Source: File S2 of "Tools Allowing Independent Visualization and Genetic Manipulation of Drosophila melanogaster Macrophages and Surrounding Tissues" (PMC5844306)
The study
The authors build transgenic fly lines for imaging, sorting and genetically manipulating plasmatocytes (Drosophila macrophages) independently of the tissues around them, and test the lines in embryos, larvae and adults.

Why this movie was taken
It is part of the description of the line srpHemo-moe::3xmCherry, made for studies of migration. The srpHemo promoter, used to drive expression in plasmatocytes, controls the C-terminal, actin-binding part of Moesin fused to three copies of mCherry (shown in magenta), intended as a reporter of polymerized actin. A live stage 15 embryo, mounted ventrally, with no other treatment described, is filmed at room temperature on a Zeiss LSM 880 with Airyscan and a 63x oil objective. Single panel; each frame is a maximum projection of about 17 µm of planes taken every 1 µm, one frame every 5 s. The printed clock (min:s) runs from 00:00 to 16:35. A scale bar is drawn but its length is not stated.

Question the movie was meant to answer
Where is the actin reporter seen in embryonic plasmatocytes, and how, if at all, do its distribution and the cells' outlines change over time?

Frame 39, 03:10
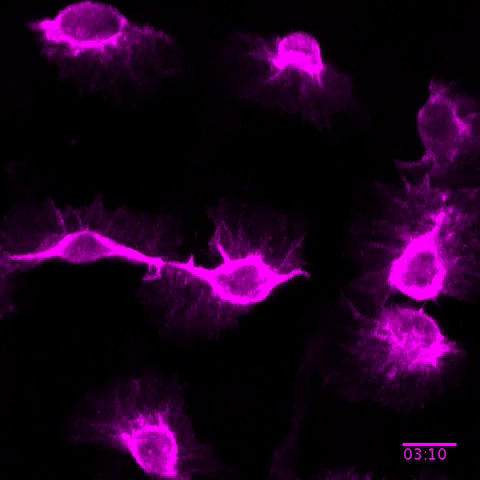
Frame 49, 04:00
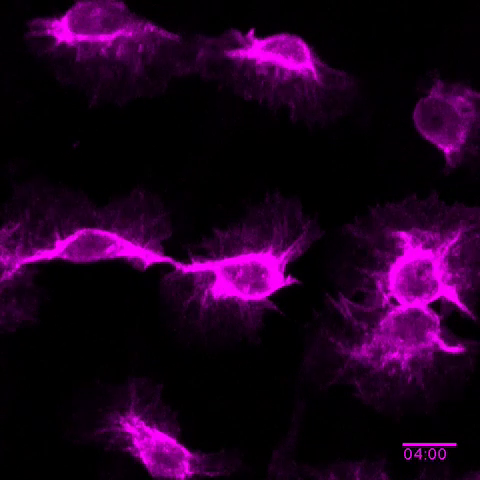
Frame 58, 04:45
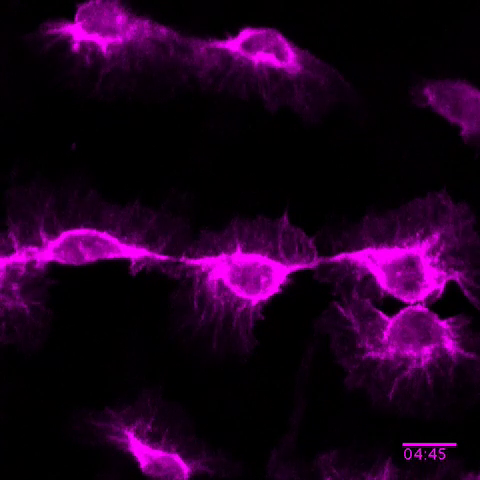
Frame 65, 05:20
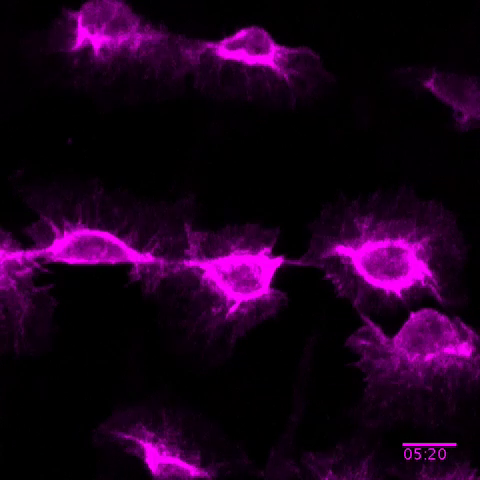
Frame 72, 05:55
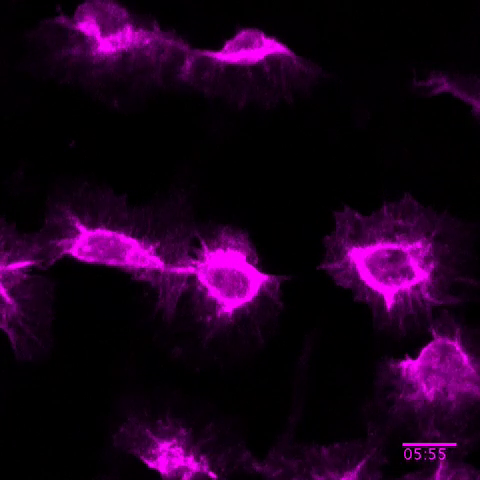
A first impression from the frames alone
A chain of up to four plasmatocytes joined end to end by reporter-rich actin strands, with one smooth side. Seen: around 04:40 to 04:45 strands run almost in one line from the left-edge process through the left and central bodies to the upper right-hand cell. The left cell keeps its lamella mainly above this line and has a smooth lower side; the upper right-hand cell also spreads mainly upward, whereas the central cell has lamella on both sides. Known: work in other embryos describes an aligned actin fibre between two colliding plasmatocytes (PMC4398973). Inference: actin alignment may pass through a cell from one contact to the next, making a multicellular cable that suppresses protrusion alongside it. Chance alignment of independent two-cell links in a narrow space is the main alternative.

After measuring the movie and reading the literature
Fly immune cells briefly linked in a row
In one event lasting about a minute, three fly embryo immune cells, plus probably a fourth outside the picture, were strung in a row by bright actin strands, but the film does not show that the strands act as one cable, and only one of the three visible cells had a smooth side.

A decisive test would label neighbouring cells differently, image myosin and cut a strand; this movie allows none of these. It contains one clear chain, and the checks that could be run do not support a multicellular cable.

Plasmatocytes crawl over the ventral embryo with thin lamellae, touching and parting. In this one event the row is real. The left-central strand forms by frames 29-33, the central-right strand rises from frame 52 and breaks between frames 66 and 67, and a process joins the left cell to the image edge. All three are clear for 13 frames, about 65 seconds, and strong for eight. Three bodies are visible; the fourth is inferred. A projection cannot prove contact in depth.

A common smooth side is not there. During the chain the left cell has one in 13 of 13 frames, the central cell in 0 of 13 and the right cell in 1 of 13. The left cell's smooth side also came first: it was present in 22 of 25 frames before the central link.

One result goes against calling it unrelated to contact. The smooth side lasted while the left-edge link did (75 of 78 frames), largely vanished when only the central link remained (9 of 58), and was absent in all 29 unlinked frames. The central cell was one-sided in 18 of 25 frames when linked only on its right, though in just 21 of 124 one-link frames overall. A single two-cell contact may therefore go with a bare side. These are few episodes in two cells, frames are not independent, and ordinary front-rear polarity is an alternative. It is not evidence for a property of the chain.

Strand bends did not become reliably straighter on linking: 11-21 degrees at the left cell against 5-8 before, and 28-32 at the central cell against 22-26. Another estimate disagreed. Bodies already lay nearly in line, as expected if this is a row under the nerve cord (inferred).

When the central-right link broke, the central cell moved left and the left cell right, the wrong sign for a simply relayed pull. But the edge link faded almost together with it, and movement began before the break. The inner pair had stayed about 31 um apart and then closed to 15.7 um, so shared tension remains possible but untested.

The nearest work opened, PMC4398973, already shows contractile actin fibres linking two colliding hemocytes. The source paper's Figure 1H shows a linked pair only; Figure S1 was unavailable. What is left as new is one descriptive instance of such links overlapping in time.

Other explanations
1. One continuous multicellular cable that suppresses protrusion alongside (about 5%). For: three links coexist in 13 frames; strand runs into the bright rim of C. Against: C 0 of 13 and R 1 of 13 frames one-sided; no robust alignment gain; after C-R fails (f66-67) L moves right (6.2 um/min) as C moves left (5.1), not the sign for a simply relayed pull. Near-simultaneous fading of E-L confounds that single event.
2. Contact-linked suppression at single two-cell links, without any chain property (about 35%, can coexist with the best explanation). For: L and C counts by link. Against: C one-sided in only 21 of 124 one-link frames; ordinary front-rear polarity could give the same.
3. Tension shared along the row (about 15%, can coexist). For: L-C spacing 30.6-31.6 um in f40-62, then 25.4 at f72 and 15.7 at f90. Against: C already drifts left from f62 and R moves left at f64 before the break; velocity correlation of L and C in f35-60 was only 0.39 in one pair.
4. Ordinary polarity, lamella in front and cortex behind (about 40% for L's smooth side; overlaps with 2; PMC11802916).
5. Projection overlap: about 2% for L-C and C-R, about 15% for the edge link. Unlinked gaps read 0-3.

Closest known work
NEAREST: PMC4398973 (opened in passages): an actin fibre links the lamellae of two colliding embryonic hemocytes, with Zyxin, myosin II, raised tension and synchronous retraction. Same: cell type, ventral embryo, strand between touching cells, lost on separation. Differs: pairs in the passages read; here links overlap in 3 visible cells (+1 inferred), and the inner pair closes together after outer links fail. LEFT AS NEW: only this one descriptive instance of overlapping links.
PMC11802916 (passages opened): lamella in front, cortical actin at the rear; same reporter among others; may explain L's smooth side. No chain in passages read.
PMC2830251 (passages opened): hemocytes form a single line on the ventral midline, then move laterally, trapped between nerve cord and epidermis; supports a geometric row.
PMC4761371 (review passages): hemocyte contact inhibition; no multicellular cable in passages read.
PMC7862658 (search opening only; not opened): myotubes cohere through filopodia.

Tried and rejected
First tracker lost or merged cells; replaced by one checked on overlays, R and R2 used only while on those cells. Tangent bends rejected because they follow the arched cortex; strand peaks vary by window and are bounded at +/-30 deg. Sector-area asymmetry included body and neighbours; replaced by lamella reach. A check's link-number table for L is invalid (two true/false values were added as 'or'); a check replaces it. In a check the upper right cell in f136-163 was keyed by hand. My earlier statement that L's bare side did not depend on linking was too strong: a check shows it follows the edge link. Searches for multicellular hemocyte cables found none, which is not proof of absence.

